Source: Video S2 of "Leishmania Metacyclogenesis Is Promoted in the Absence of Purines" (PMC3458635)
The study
The authors grow Leishmania promastigotes, the flagellated form that lives in the sand fly, and test whether purines such as adenosine, and CGS 15943 (an antagonist of mammalian adenosine receptors), affect their growth and their development into the metacyclic form that infects mammals.

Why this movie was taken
CGS 15943 is dissolved in DMSO, so this is the solvent control, one of a set with untreated and CGS-treated cultures. It shows live Leishmania amazonensis (PH8 strain) in supplemented Grace's insect medium, pH 6.5. Cultures were started at 2×10^6 cells/ml; 1% DMSO was added after 48 h and the movie was taken 24 h later, at 72 h. Single panel, light microscopy, no fluorescent marker described. The movie is described as 10 seconds long (251 frames); no clock or scale bar is visible in the frames supplied, and no scale is stated.

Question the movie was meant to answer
What are the shape, movement and number of the promastigotes in a culture given DMSO alone?

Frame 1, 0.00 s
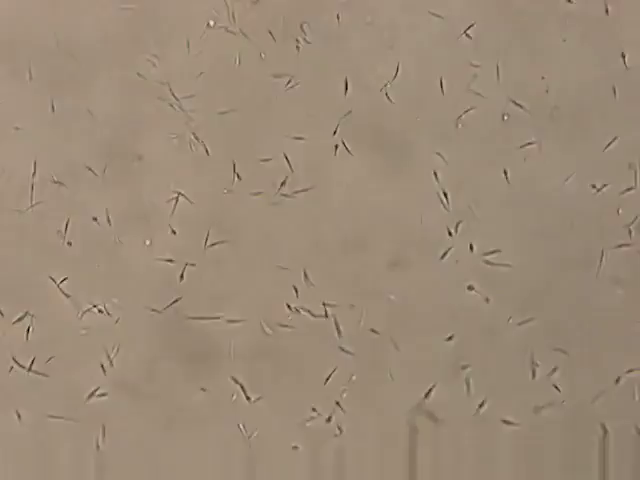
Leishmania promastigotes are single cells that a corset of microtubules beneath the membrane holds in a spindle shape. One flagellum emerges from the anterior pocket; in other work, waves running from its tip to its base pull the cell forward flagellum-first. Promastigotes cannot make purines and must import them from the sand fly gut or, here, the medium, so purine supply could plausibly act as a cue to keep dividing or to become metacyclic: small, narrow, fast, long-flagellated and non-dividing. CGS 15943 tests that purine sensing; this culture shows what its solvent does alone, 24 h after 1% DMSO.

The population looks intact at 72 h: well over a hundred cells lie scattered through the field, and most keep the slender, tapered form, so the cytoskeleton is probably sound. Bodies range from long and thin to short and stout, with a few rounded, as expected of an unsynchronised culture mixing growth and division stages. Several cells meet in V shapes or end to end; these may be late divisions, adhering cells or chance overlaps. Flagella are too poorly resolved to identify metacyclics, and compression smears cells along the bottom edge, so counts there are unreliable. Motility cannot be judged from one frame.

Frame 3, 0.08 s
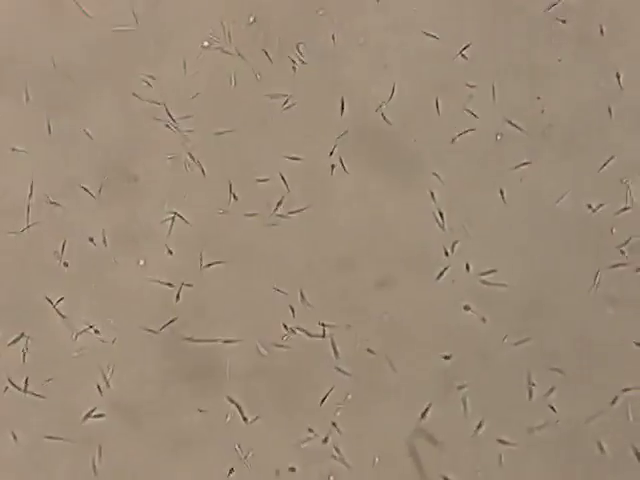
The promastigotes show little individual swimming over these 80 ms. Nearly all of them shift together, by about a body length and in the same direction, while keeping their spacing and angles. The blurred background patches move with them, so the camera or stage moved. Flagella would drive cells along their own axes, in many directions. In other work, Leishmania promastigotes swim at roughly tens of micrometres per second and beat around 20 times a second, so this interval covers only a beat or two and a fraction of a body length. Near-stillness therefore does not mean DMSO has paralysed them.

Against that shared shift, a few cells do change: one short cell turns from tilted to level, and another bends into a smoother arc. Beating or tumbling could cause this, as could refocusing. The V-shaped and end-to-end groups stay together, too briefly to separate adhesion from division. The smear along the bottom edge has cleared, revealing tapered cells there that could not be counted before.

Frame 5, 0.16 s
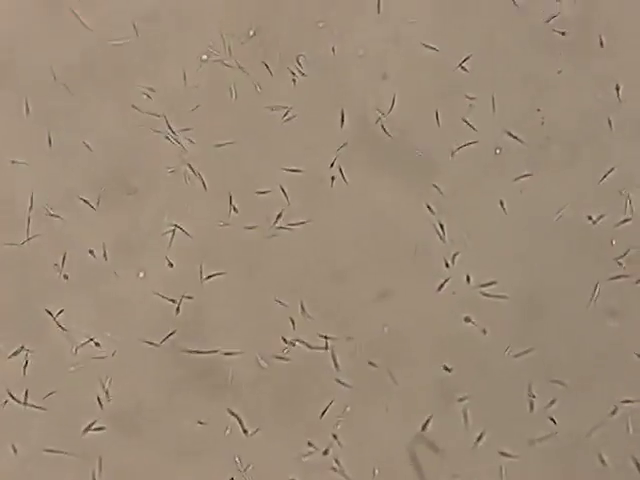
A minority of the promastigotes are now turning independently, which points to working flagella under DMSO. The whole field again drifts together, by roughly half a body length, but on top of this a few cells pivot while their neighbours hold their angles. In one loose trio, a cell steepens with its broad end still beside its partners. Beside the lower-left crossed group, a faint cell tilts and sharpens over successive frames, as though swinging into the focal plane. Refocusing alone would alter the neighbours too, so it is now a weaker explanation, though tumbling in local flow remains possible.

Leishmania elsewhere can switch from the propulsive tip-to-base wave to a slower, asymmetric base-to-tip beat that reorients the cell. That may be happening here, but the flagella are not resolved. No cell clearly swims past its neighbours, and most contacts persist. The long end-to-end pair now shows a slight gap, too small and variable to call separation or completed division.

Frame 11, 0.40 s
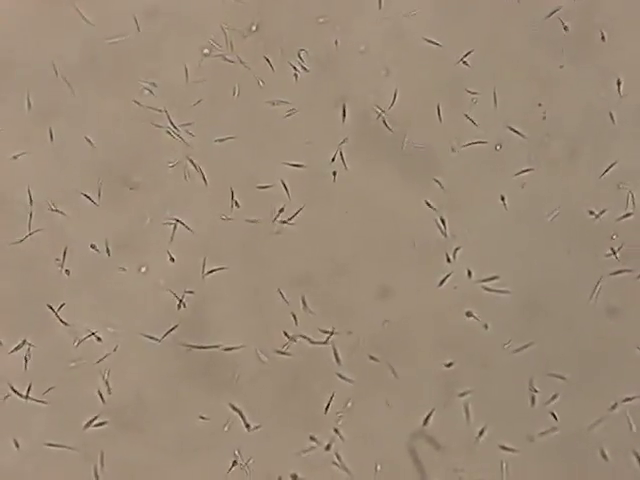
A minority of promastigotes are now changing position as well as angle, the clearest sign yet of flagellar propulsion under DMSO. A slightly arched cell levels out and advances about a third of its body length toward a small bright body that shares only the field's slight shift. If its body is about 10 µm long (no scale is given), that is roughly 15 µm/s, within the usual range for *Leishmania*. Near the bottom edge, another cell moves further into view.

Others mainly reorient: one in the Y-shaped group swings across its partner, and near the right edge two touching cells swing into an X while the pair just above them keeps its shape. Thermal rotation should turn rods this size only a few degrees in 0.24 s, and neighbours hold their angles, so beating is likelier than flow or diffusion. The field's shared motion now reverses back and forth, so the earlier "drift" was probably camera shake.

Most cells barely travel. The long end-to-end pair stays aligned with little change in its gap, giving no evidence of completed division.

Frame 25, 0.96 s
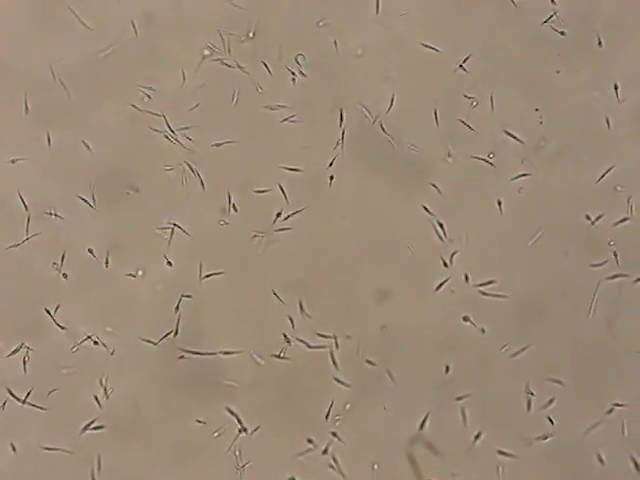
Swimming promastigotes are now making and breaking contacts within about half a second, so at least some of the pairs and chains are passing encounters, not unfinished divisions. In the crossed group above the V-shaped pair, one cell slips free, swings upright and travels roughly a body length until it meets the pair. That is about 20 µm/s if the body is about 10 µm, again consistent with flagellar propulsion under DMSO. Elsewhere, one arm of an inverted V straightens and lines up beneath another cell, while an X-shaped pair near the right edge comes apart.

Beside the lower-left crossed group, a cell swings through roughly a right angle and ends against its neighbours. Its partners barely turn, so local flow is unlikely; an asymmetric reorienting beat is possible, but its flagellum is unresolved.

Most cells still stay put, including the long end-to-end pair. They may be resting, adhering to the glass or beating ineffectively. Their stillness cannot be blamed on DMSO without the untreated culture.

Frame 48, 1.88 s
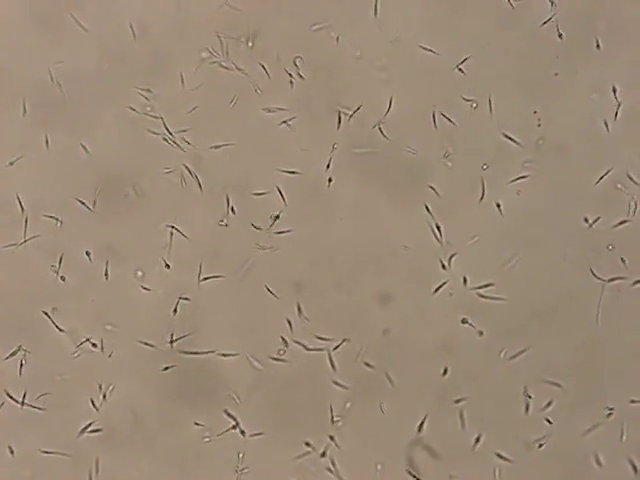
Flagellar propulsion still looks like the best explanation for the moving minority, and contacts again prove flexible. The cell that swung up to the V-shaped pair tilts to lie alongside one arm, then the two cross. They pivot freely while touching, so they are neither rigidly bound nor likely to be unfinished daughters. A small cell touching the end-to-end pair pulls away without disturbing it, while another slips around a bright round body.

Near an upright neighbour, one tilted cell advances almost a body length roughly along its own axis, as flagellar thrust predicts and flow shared with neighbours would not. The arched cell beside the small bright body appears to swing upright and move past it. The body shifts the same way, perhaps dragged by the cell or its wake.

Cells near the right edge form a new junction. Most others hold position, so motility remains uneven under DMSO; no division is visible, and under a second is too short to judge growth.

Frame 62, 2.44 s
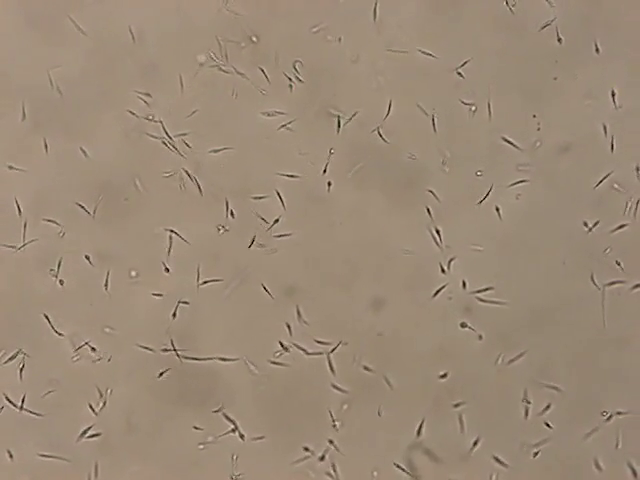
Some promastigotes are holding a course for more than half a second, so the flagellar beat under DMSO can be sustained, not just twitchy. One tilted cell crosses the tip of its upright neighbour along its own axis and emerges on the other side, while the neighbour barely moves. The cell that slipped around the bright body glides on for more than its own short length, levelling out. Near the right edge, the lower cell of a junction breaks away and travels over a body length, perhaps 20-30 µm/s if a typical body is 10 µm. That again favours a passing encounter over an unfinished division.

Other cells turn without getting far. A short cell beneath the end-to-end pair rocks level, then steepens, possibly through asymmetric beats or a tethered tip. Above it, the crossed cells pivot until one touches the pair's end, while the pair itself stays aligned. Most cells still hold position, and no division is visible.

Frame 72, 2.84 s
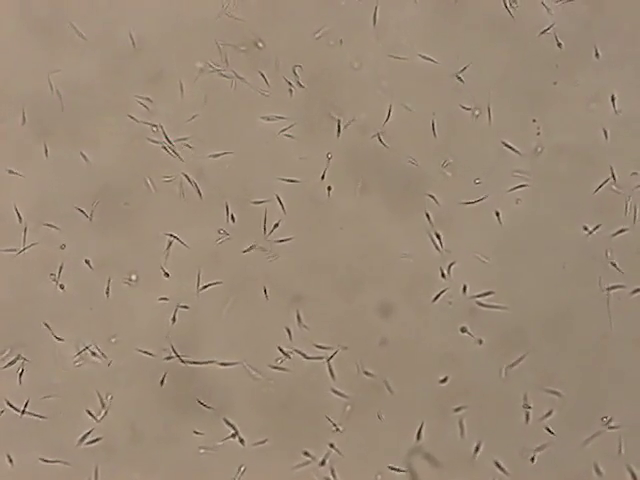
The moving minority keeps swimming and breaking contacts under DMSO, and its flagella seem to work at different strengths. Near the right edge, the cell that broke from its junction keeps going, covering more than a body length before it meets a tilted neighbour and forms a V. That is roughly 35 µm/s if its body is about 10 µm, the fastest estimate so far. The tilted cell that crossed its upright neighbour also keeps to its line, paling as it probably leaves the focal plane. In the lower chain, the end cell slips off, levels and then tips the other way, leaving its partners in place. This again suggests weak, reversible contact, not a late division.

Other cells mainly steer. The arched cell right of centre swings from steep to nearly level, continuing a turn that has kept one direction since the start and now amounts to about half a circle. So regular a turn suggests a sustained asymmetry in its beat or the nearby glass bending its path. The short cell beneath the end-to-end pair turns almost upright with little travel. A slender cell left of centre steepens and shortens in view, probably tipping out of the focal plane.

The end-to-end pair stays aligned, most cells hold position, and no division is visible.

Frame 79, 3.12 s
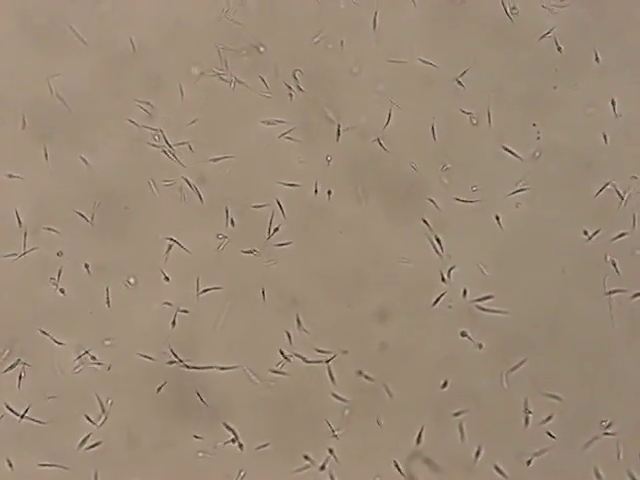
Flagellar thrust under DMSO continues to break contacts. In the centre of the field, a slender promastigote that had looked joined to a small round body pulls away along its own axis, travels about a body length and straightens upright. If its body is about 10 µm, that is about 30 µm/s, in line with the earlier fast swimmers. The round body barely moves, so the two were only touching: it was not a swollen end of the cell, and nothing suggests a dividing pair. Near the right edge, the V opens into an inverted V as one cell slides down past its partner.

Others turn more than they travel. The isolated cell below the end-to-end pair and one at the bottom edge both steepen, the latter from nearly level. The short cell beneath the pair tips back from upright, and an arm of the lower-left crossed group swings to level. Asymmetric beats or tethered tips could explain this.

The end-to-end pair and most other cells hold position.

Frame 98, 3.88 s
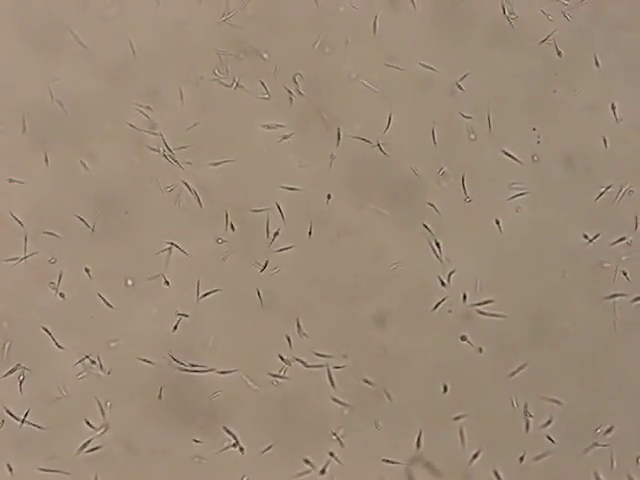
Flagellar propulsion under DMSO now holds two promastigotes on straight courses. The slender cell that left the round body in mid-field swims on along its axis for about two and a half body lengths, roughly 30-35 µm/s if its body is 10 µm, while the round body stays behind. The tilted cell that crossed its upright neighbour has kept one heading for over two seconds and adds another body length and a half, now pale and probably out of the focal plane.

Other cells pivot rather than progress. The arched cell swings on in its usual direction from level to upright, with a small bright body at its lower end. The two may be stuck together for now, although the body was already drifting slowly while the cell was well clear of it. The bottom-edge cell that steepened earlier swings back to nearly level, as an alternating or tethered beat might produce.

The isolated cell below the end-to-end pair turns upright, then fades and reappears pale with the opposite tilt while its neighbours stay sharp, so it probably left the focal plane. The pair itself now looks slightly staggered, with a crossed cell lying along one member, but neither member has separated. Most cells still hold position.

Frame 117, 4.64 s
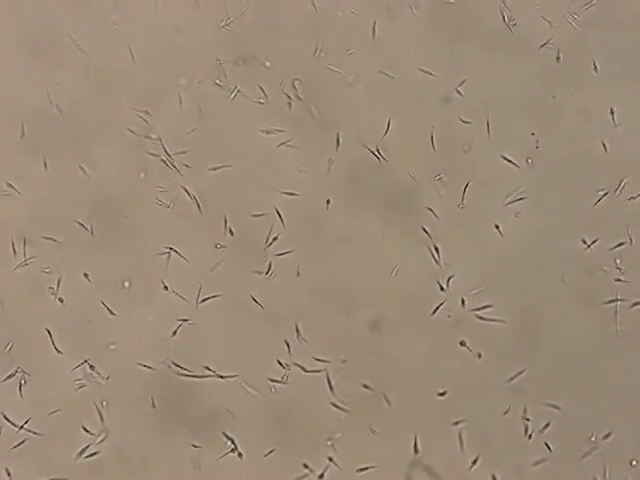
Two straight swimmers show that a flagellar beat under DMSO can hold thrust and heading for seconds. The tilted cell that crossed its upright neighbour has now kept one line for nearly three seconds, covering about six body lengths at a steady 20-25 µm/s if its body is 10 µm. The slender cell that left the mid-field round body advances in near-equal steps for about two and a half more lengths, roughly 30-35 µm/s. It fades as it goes, probably by dipping out of focus.

Another short cell turns repeatedly just below a cluster in mid-field, going level, upright and tilted within half a second with little net travel. Asymmetric beating or a tethered end would fit; neighbours do not turn with it, which argues against flow.

Contacts remain loose. A small cell at the corner of the lower chain slides along its upright partner from one end to the other, and a slender cell passes across a rounder body to its opposite side. The arched cell keeps the bright body at its lower end while turning and gains little ground, so a temporary attachment remains possible. A cell now crosses the end-to-end pair's joint, but most cells hold position and none divides.

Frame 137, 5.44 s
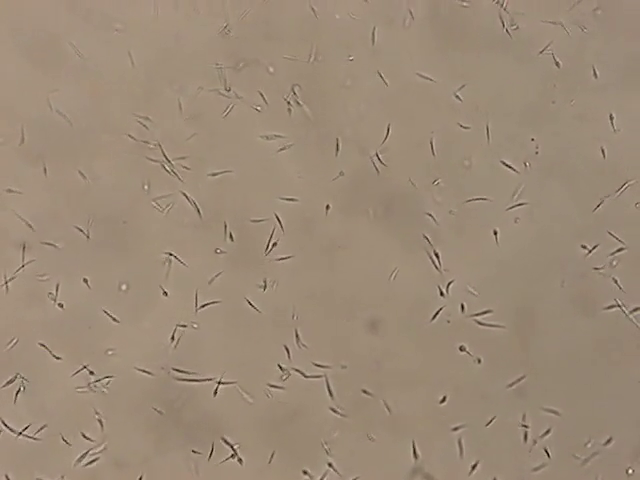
Turning now dominates the flagellar work under DMSO. The cell crossing the end-to-end pair lifts clear, levels, then swings on in the same direction until it stands steeply across the pair's joint. This roughly 100° sweep leaves the pair in place, so flow is unlikely; asymmetric beating, perhaps pivoting on contact, would explain it. The arched cell has now turned through a full circle in one direction since the start, about 70° per second, which shows steady curved swimming and not a series of separate swings. It moves off its small bright body at about 5.2 s, so any attachment was brief.

Straight swimming continues too: the long-running tilted cell reaches a pale pair near the top of the field and crosses it without visibly scattering it. A slender cell separates from a stouter dark neighbour, turns, and appears to tuck in beside the small cluster below. That is about two body lengths, or 25 µm/s if its body is 10 µm, again a loose contact rather than a division.

Some movements come in bursts: the long sinuous cell at lower left holds still for half a second, then swings sharply to a shallower angle, suggesting an intermittently active beat. Most other cells hold position, and none visibly divides.

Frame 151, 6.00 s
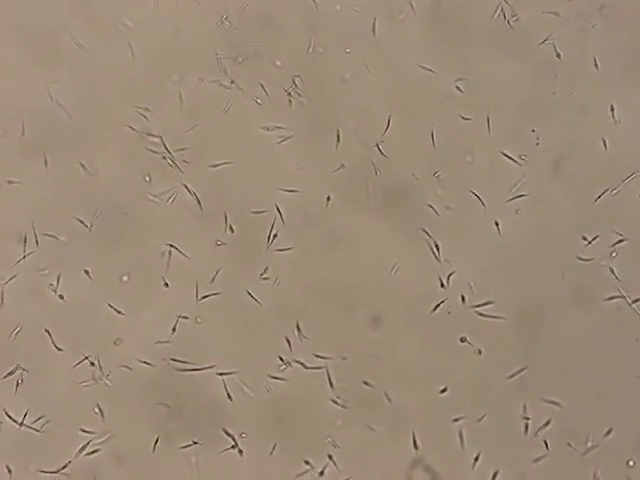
The moving promastigotes keep combining steady thrust with turning under DMSO. One cell enters from the bottom edge and swims along its own axis for about 1.5 body lengths beyond the field's shared shift, roughly 25-30 µm/s if its body is 10 µm. In the lower-left crossed cluster, a short arched cell works free and glides off about a body length, leaving the others behind: another loose contact.

Below the nearby angled chain, a pale cell swings from steep to level while its upper partners hold still, more consistent with asymmetric beating about a contact than with flow. The cell crossing the end-to-end pair's joint tips past upright and slides down until mainly its upper end touches. The pair stays roughly aligned.

The arched cell right of centre turns smoothly through about 55° in the 0.56 s, still in the direction of its first circle, as a sustained curved path would require. The long sinuous cell behaves differently: it steepens again, reversing its earlier swing, as an intermittent beat might produce. Most cells hold position, and none visibly divides.

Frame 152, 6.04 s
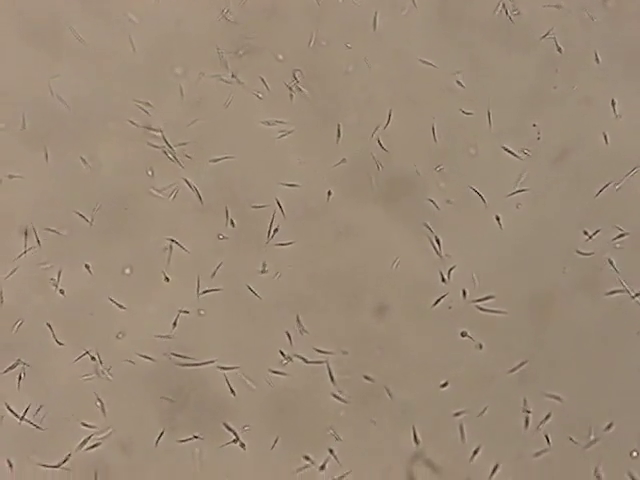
The promastigotes have had time for only about one flagellar beat, taking the roughly 20 per second known from other work, so little changes beyond the field's shared shift. The clearest independent movement is a turn. Below the mid-field cluster, a short cell, probably the one that turned repeatedly earlier, swings from tilted to nearly upright above its level partner, while the cells around them keep their angles. That is some 30° in 0.04 s, whereas thermal rotation should give only a degree or two, so an asymmetric beat, perhaps pivoting on the contact, is likelier. A tilt out of the focal plane could exaggerate the angle, since both cells also look fainter.

A short cell at the crossed group above mid-field may also be swinging clear of its partners, but one step cannot separate that from movement into focus. The end-to-end pair and most other contacts persist, and this interval is too brief to measure swimming speed.

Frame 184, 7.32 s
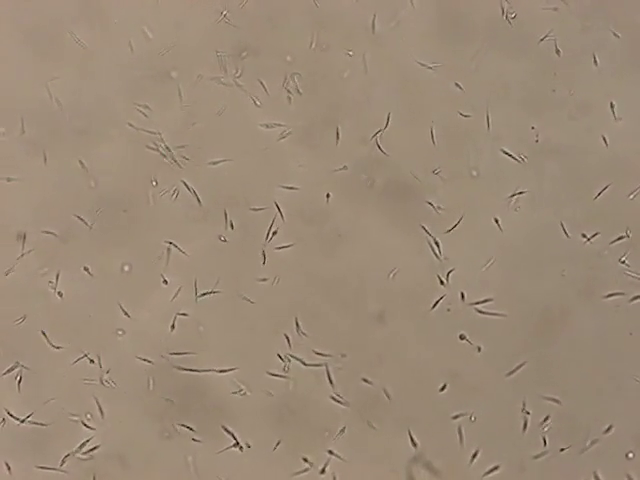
Flagellar turning under DMSO now carries some promastigotes along curved paths. The pale cell below the angled chain first pivots about the end that touches the chain's foot, from level toward steep, until about 6.5 s. It then glides past the chain through upright to the opposite tilt, in all nearly three body lengths in 1.3 s, or 20-25 µm/s if its body is 10 µm. For a few tenths of a second a thin thread, possibly a flagellum, spans the gap between its rear end and the chain, so the pivot may have been a brief tether that gave way. Right of centre, the arched cell also turns through upright and descends over a body length toward a chain, still in the direction it has turned since the start. Thrust combined with an asymmetric beat could produce such arcs.

Contacts also re-form: the repeatedly turning short cell moves up close to the mid-field cluster. Near the bottom edge, a steep cell crosses a level one and both rotate before nearly aligning.

The end-to-end pair, released by its crossing cell, lines up with almost no visible gap, so separation is still unsupported. The sinuous cell stays steep, then swings shallow in the last 0.2 s, another burst. Most cells hold position, and none visibly divides.

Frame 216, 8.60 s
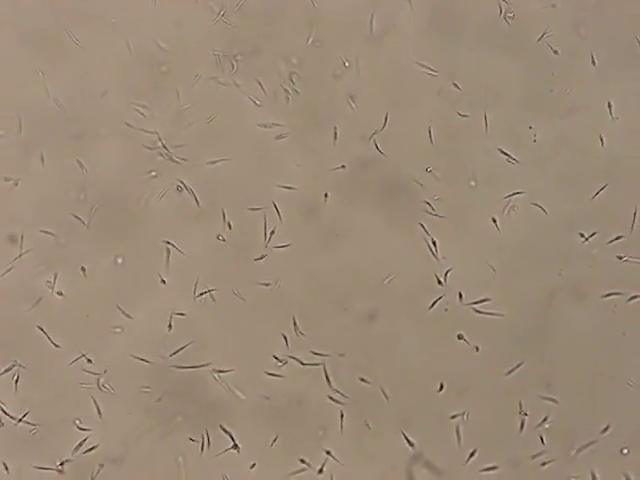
Slow, continuous turning under DMSO now stands out beside the earlier abrupt swings. The cell above the end-to-end pair rotates from level to about 35° over roughly a second, its lower end staying nearly in place, while below the pair a pale cell sweeps from upright to level without travelling far. The pair between them does not rotate, so flow is unlikely; a sustained asymmetric beat, with the first cell perhaps tethered at one end, would fit. The sinuous cell instead steepens by 7.76 s, then holds.

The pair's joint now looks looser: its right member tilts, then levels slightly offset as pale cells reach its underside. This hinging favours two touching cells, though an incomplete division is not excluded.

Right of centre, the arched cell touches the chain, keeps turning in the same direction and leaves toward a neighbouring group, where I lose it. By then it has turned through more than one and a half circles since the start. A curved cell farther right glides about one and a half body lengths, roughly 12 µm/s if its body is 10 µm, while turning from steep toward level. Most cells hold position, and none visibly divides.

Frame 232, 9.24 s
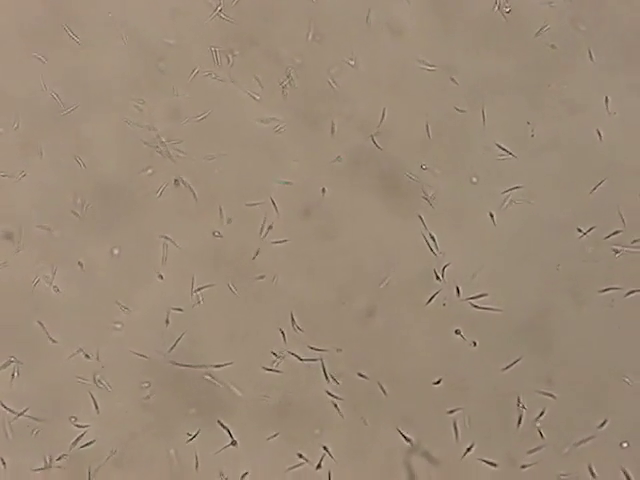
Flagellar turning still dominates in the moving minority under DMSO, and some of it is a fast, regular rocking. The short cell below the mid-field cluster stands upright at about 8.7 s, is nearly level at 8.88 s, upright again at 9.04 s and leaning well over by 9.2 s. It returns each time through the same angles, so it rocks and does not spin, at roughly three swings per second. It gains little distance and its neighbours hold their angles, so beating is likelier than flow. The asymmetric turning beat in *L. mexicana* runs at about 5 per second (PMC7595685), a similar pace, though this flagellum is not resolved.

Turning also rearranges contacts. At the lower chain's end, one cell begins to swing steeply toward its upright partner in the last 0.2 s, while an upright cell below tilts and moves toward the chain. A short dark cell farther right pivots in place from steep to nearly level.

The end-to-end pair realigns into a smooth arc without a visible gap, so its loosened joint was temporary and did not lead to separation. Many cells on the left pale together, probably through a focus change, not failing motility. Most cells hold position; none visibly divides.

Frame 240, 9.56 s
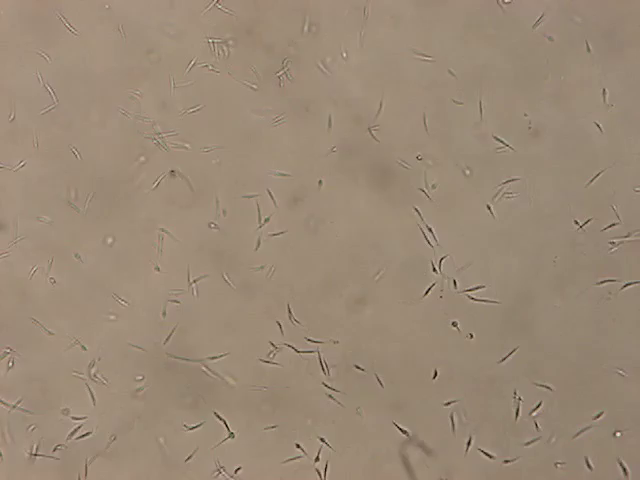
The short dark promastigote right of the lower chain reverses its last turn, rotating from nearly level to upright over about 0.3 s, mostly after 9.36 s, while staying roughly in place. It swings back through the angles it has just passed and its neighbours hold theirs, so the cell is rocking, probably from a continuing beat that steers without propelling.

Thin threads now show beside some cells, including near the arched cell at mid-right and beyond the tapered end of a tilted cell near the right edge. These are probably flagella, revealed by a cleaner, less compressed image instead of newly grown. They are too faint to measure or use to identify metacyclics. On the left, cells gain slightly crisper edges but remain pale-centred outlines where they had been dark, which is what defocus does; their paling therefore says nothing about their health.

The end-to-end pair kinks slightly at its joint but stays together. Most cells remain slender and in place while a minority turn, and none visibly divides. Any effect of DMSO on motility or number still needs the untreated comparison.

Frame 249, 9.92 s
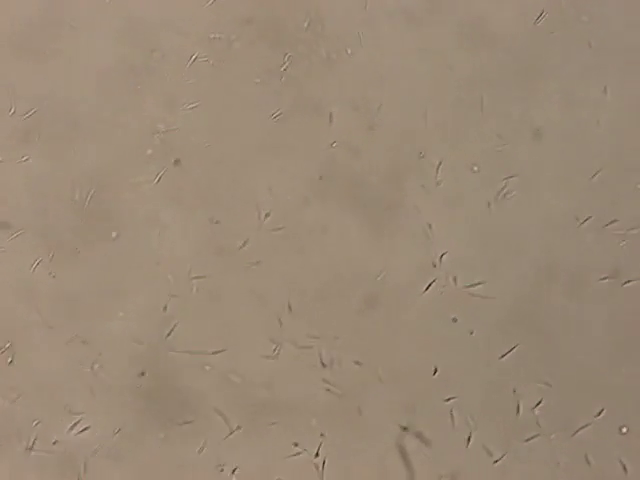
Flagellar thrust under DMSO is still moving cells off their neighbours. In mid-field, the short promastigote that has been rocking just below a small group swings from steep to a slant and moves about a body length away while its former neighbours keep their arrangement. That is roughly 20-25 µm/s if its body is 10 µm, so this contact too was loose, not an unfinished division. Near the bottom right, a nearly level cell tips up and moves toward a neighbour, apparently making a V. The short dark cell that had turned upright now stays so, and the end-to-end pair remains together.

Many cells pale or vanish at 9.92 s, in a single 0.04 s step, while some nearby stay sharp. In that time even the fastest swimmer seen would cover only 1-2 µm, so this is probably a compression fault, not departure or lysis, and the cells should not be counted here. Over ten seconds, the culture shows mostly slender cells and a motile minority, with no visible division; growth and metacyclic development lie beyond its reach.

